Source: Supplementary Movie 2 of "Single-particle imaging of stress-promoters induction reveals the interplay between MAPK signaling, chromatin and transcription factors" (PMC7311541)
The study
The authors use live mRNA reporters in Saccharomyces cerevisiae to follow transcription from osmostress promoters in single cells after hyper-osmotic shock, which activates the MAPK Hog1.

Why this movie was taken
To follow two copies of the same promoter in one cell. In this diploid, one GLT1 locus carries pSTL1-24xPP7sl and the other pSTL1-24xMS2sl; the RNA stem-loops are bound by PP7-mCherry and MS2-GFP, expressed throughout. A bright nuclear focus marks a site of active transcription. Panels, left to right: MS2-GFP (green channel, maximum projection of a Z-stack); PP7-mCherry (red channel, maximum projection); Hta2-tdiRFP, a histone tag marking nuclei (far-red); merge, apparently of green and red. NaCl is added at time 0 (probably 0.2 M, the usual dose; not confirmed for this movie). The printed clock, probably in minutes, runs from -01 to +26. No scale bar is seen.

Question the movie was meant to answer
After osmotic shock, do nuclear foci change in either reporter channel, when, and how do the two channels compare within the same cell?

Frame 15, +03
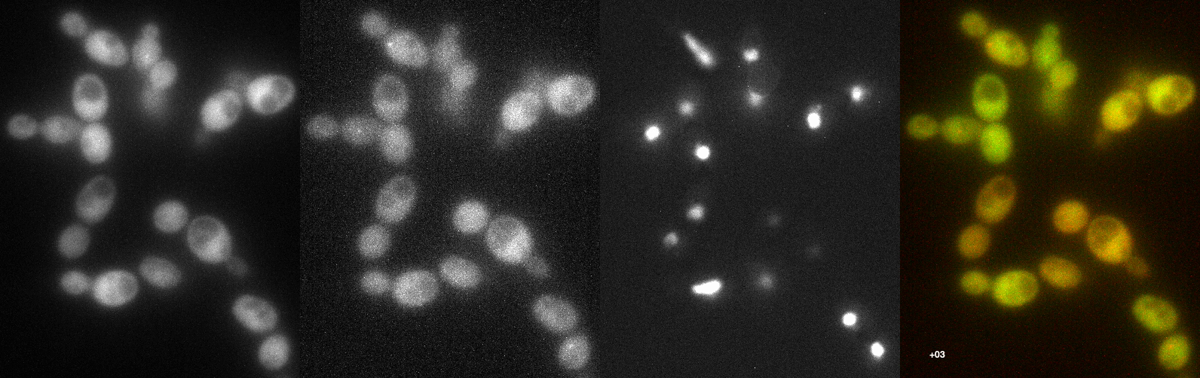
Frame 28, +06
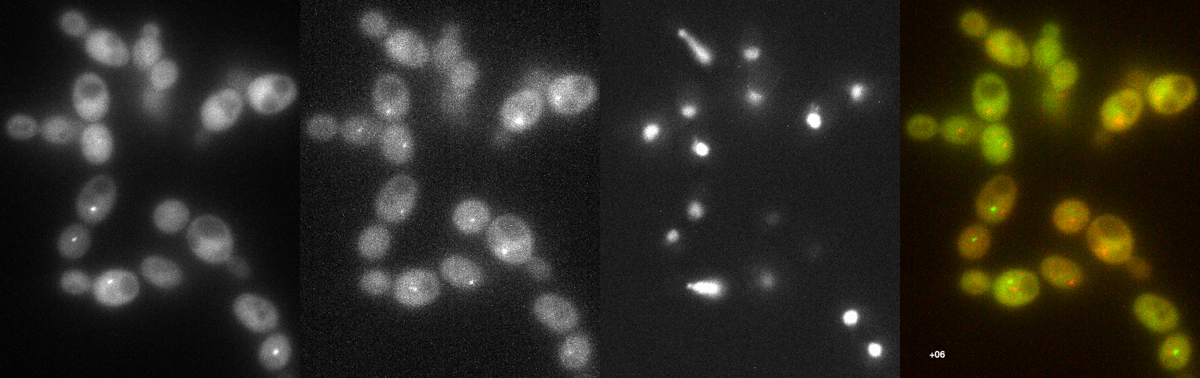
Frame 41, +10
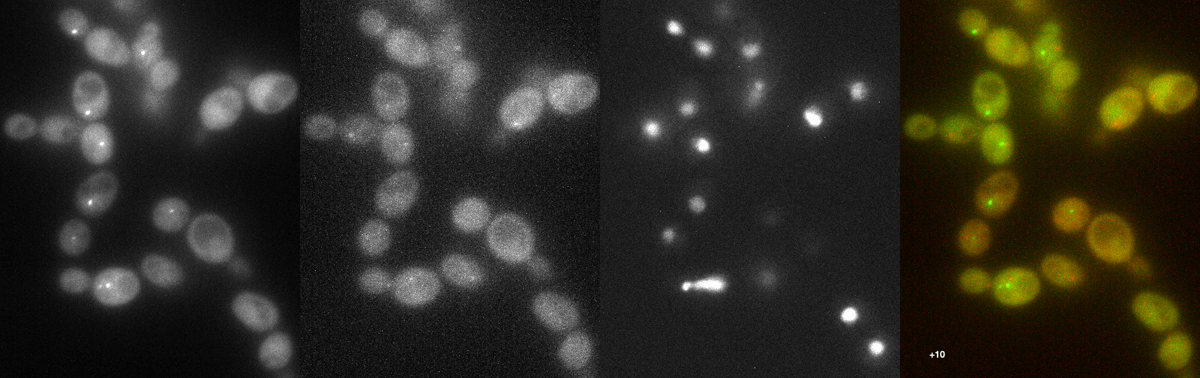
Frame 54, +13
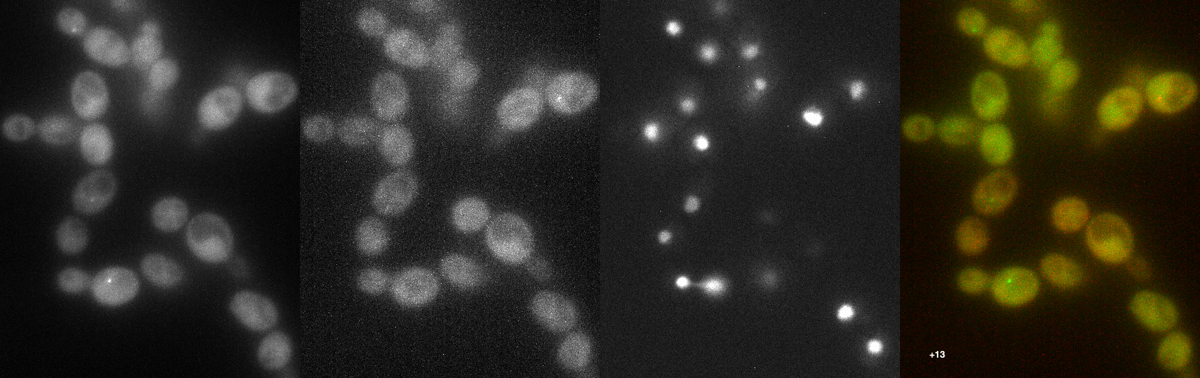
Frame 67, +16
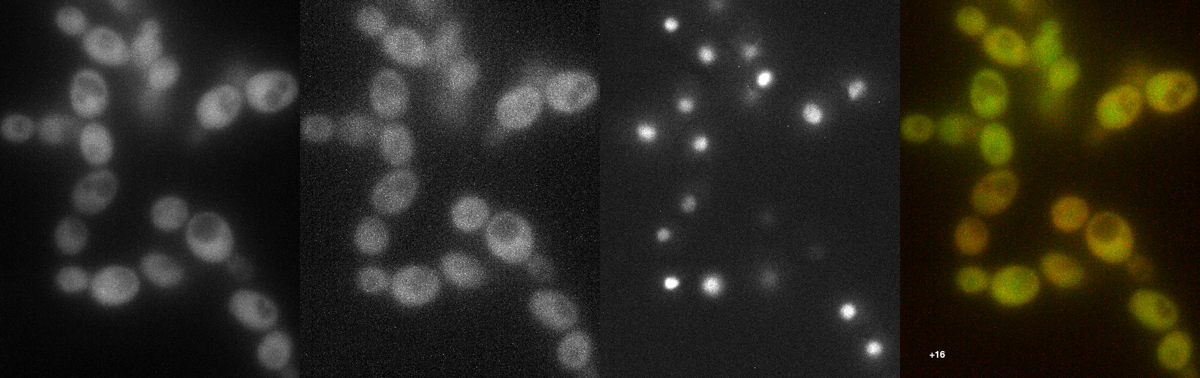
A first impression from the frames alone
PP7-mCherry pulse tends to end earlier as well as start earlier, which a simple sensitivity difference does not predict. Seen: in the touching upper-left cells and round central cell PP7-mCherry appears first and fades first, leaving MS2-GFP alone. In the dividing cells and the oval cell MS2-GFP also outlasts PP7-mCherry. Inference: a reporter that was merely more sensitive should appear earlier and disappear later. A pulse shifted at both ends instead suggests a real delay between the two copies, slower release or clearance of MS2 loop RNA at the gene, or stronger mCherry bleaching that trims the end. The far-left cell's first MS2-GFP flash falls inside its PP7-mCherry pulse, and the right cell of the upper-right pair keeps PP7-mCherry late, so the shift is not universal.

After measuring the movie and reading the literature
Red reporter spots switch off before green ones
In 10 of 11 yeast cells where both copies of one stress gene lit up, the red-labelled spot faded before the green one, a mismatch the authors already plot as an average and put down to the red label, although the cause is not tested.

The test that would settle the cause, swapped colours and loops in one diploid, does not exist in the paper and cannot be run on these movies. What follows separates what is seen from what is not tested.

Salt opens a window of about ten minutes in which STL1 can fire. This diploid reports one copy with PP7-mCherry and the other with MS2-GFP. I registered the movie and traced the brightest compact spot in each cell. Among 11 cells with both reporters, red stops first in 10, by 2.3 min on average (p=0.003; sign-flip p=0.004), though by more than a minute in only 8. The lag survives thresholds at each trace's own half-peak. Red starts first in 8 of 11, but that lag is not significant (p=0.12), and only 7 of 11 are shifted at both ends. Spots in the two channels lie apart, and the montage shows the order. So 'ends earlier' holds for these cells; 'the whole pulse is shifted' is only a tendency.

Why? Movie 1 reads the same promoter with PP7-GFP in haploids: 12 loci end at 12.7 min, like MS2-GFP (12.5) and unlike PP7-mCherry (10.2). Late ending thus needs no MS2 loops, which favours the mCherry readout. Supplementary Fig 7 helps: more coat protein alone brings End Times forward, so ends are contrast-sensitive.

Several measurements go against this. Five cells with red only keep their spot to a median of 13.0 min, later than red in two-colour cells (p=0.020), so mCherry does not clip every pulse. Unpaired, red and green ends differ weakly (p=0.19). Cytoplasmic bleaching is similar, 18% and 13%. Matching signal-to-noise left a 2.0 min lag, and degrading Movie 1 to red levels trimmed only a minute. PP7-GFP also starts earlier than MS2-GFP (p=0.049), which mCherry cannot explain. I therefore give the mCherry readout about 45% and chance among independent copies about 25%.

The source already holds the finding. Supplementary Fig 6b plots both means with red falling about 2.5 min earlier, and its caption names the discrepancy and blames low signal and bleaching. Paired end times are not given. Left as new are the per-cell lags, the bleaching figure for this diploid, and the red-only loci. The nearest other paper opened, PMC9311490, uses the same allele pair of reporters in flies but concerns amplitude. I rate this a known readout caveat, real but modest.

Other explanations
1. Independent copies in one small field, chance pairing (about 25% for the end lag; likely most of the start lag). For: 11 cells; unpaired p=0.19; red-only loci end late; red start and end times are linked (rho 0.49, p=0.05; half-peak 0.66, p=0.005), so a chance run of early red starts would bring some early ends. Against: paired p=0.003-0.004; the three-experiment mean in Supp Fig 6b has the same end shift.
2. MS2-loop RNA or coat protein: later labelling or slower release (about 15%). For: PP7-GFP starts earlier than MS2-GFP (3.7 vs 6.9 min, p=0.049), so the late start goes with MS2. Against: PP7-GFP ends as late as MS2-GFP; published rise times of the two are close.
3. Red ends early only where the green copy is also on, for example competition between copies (about 8%). For: p=0.020, 11 vs 5 loci. Against: found after the fact, red-only loci also tend to start late (p=0.07), one is out of focus, no replicate.
4. Real fixed delay between copies (about 5%). Against: start lag not significant; start and end lags not correlated in cells (rho 0.25, p=0.46); Supp Fig 6d scatters to both sides by eye.
5. mCherry bleaching alone (about 2%). Against: bleaching measurement and red-only loci seen late.
6. Bleed-through: rejected.

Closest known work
Nearest: PMC7311541, the source (opened in passages with figures and supplements): same strain, same end shift in the population mean, with an explanation. Left as new: paired end lags (10 of 11 cells), the bleaching measurement in this diploid, and the late end of red-only loci.
PMC9311490 (opened, passages): MS2-GFP and PP7-mCherry on two alleles in fly embryos; concerns amplitude competition between alleles; end-time bias not seen in the passages read.
PMC8162642 (opened, passages): two-colour MS2-mCherry/PP7-GFP on one transcript with an interlaced-loop calibration; the calibration this movie lacks.
PMC13651875 (opened, passages): two MS2-tagged proviral copies, uncorrelated in the basal state; one colour.
Searches of open titles and abstracts gave no paper on MS2 versus PP7 end-time bias in yeast.

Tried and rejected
Channel bleed-through (spots apart). Duplicate frames. Pure threshold effect (own-peak thresholds keep the lag). Bleaching plus low signal as the whole cause (lag stays 2.0 min; Movie 1 degraded gives 11.7 min). Fixed delay between copies. MS2 loops needed for late ending (Movie 1). mCherry cutting every pulse at about 10 min (red-only loci to 13-14 min). Limits: 8-bit display pixels, max-in-cell traces, post hoc red-only comparison, and simulations that do not model camera offset or the authors' segmentation.

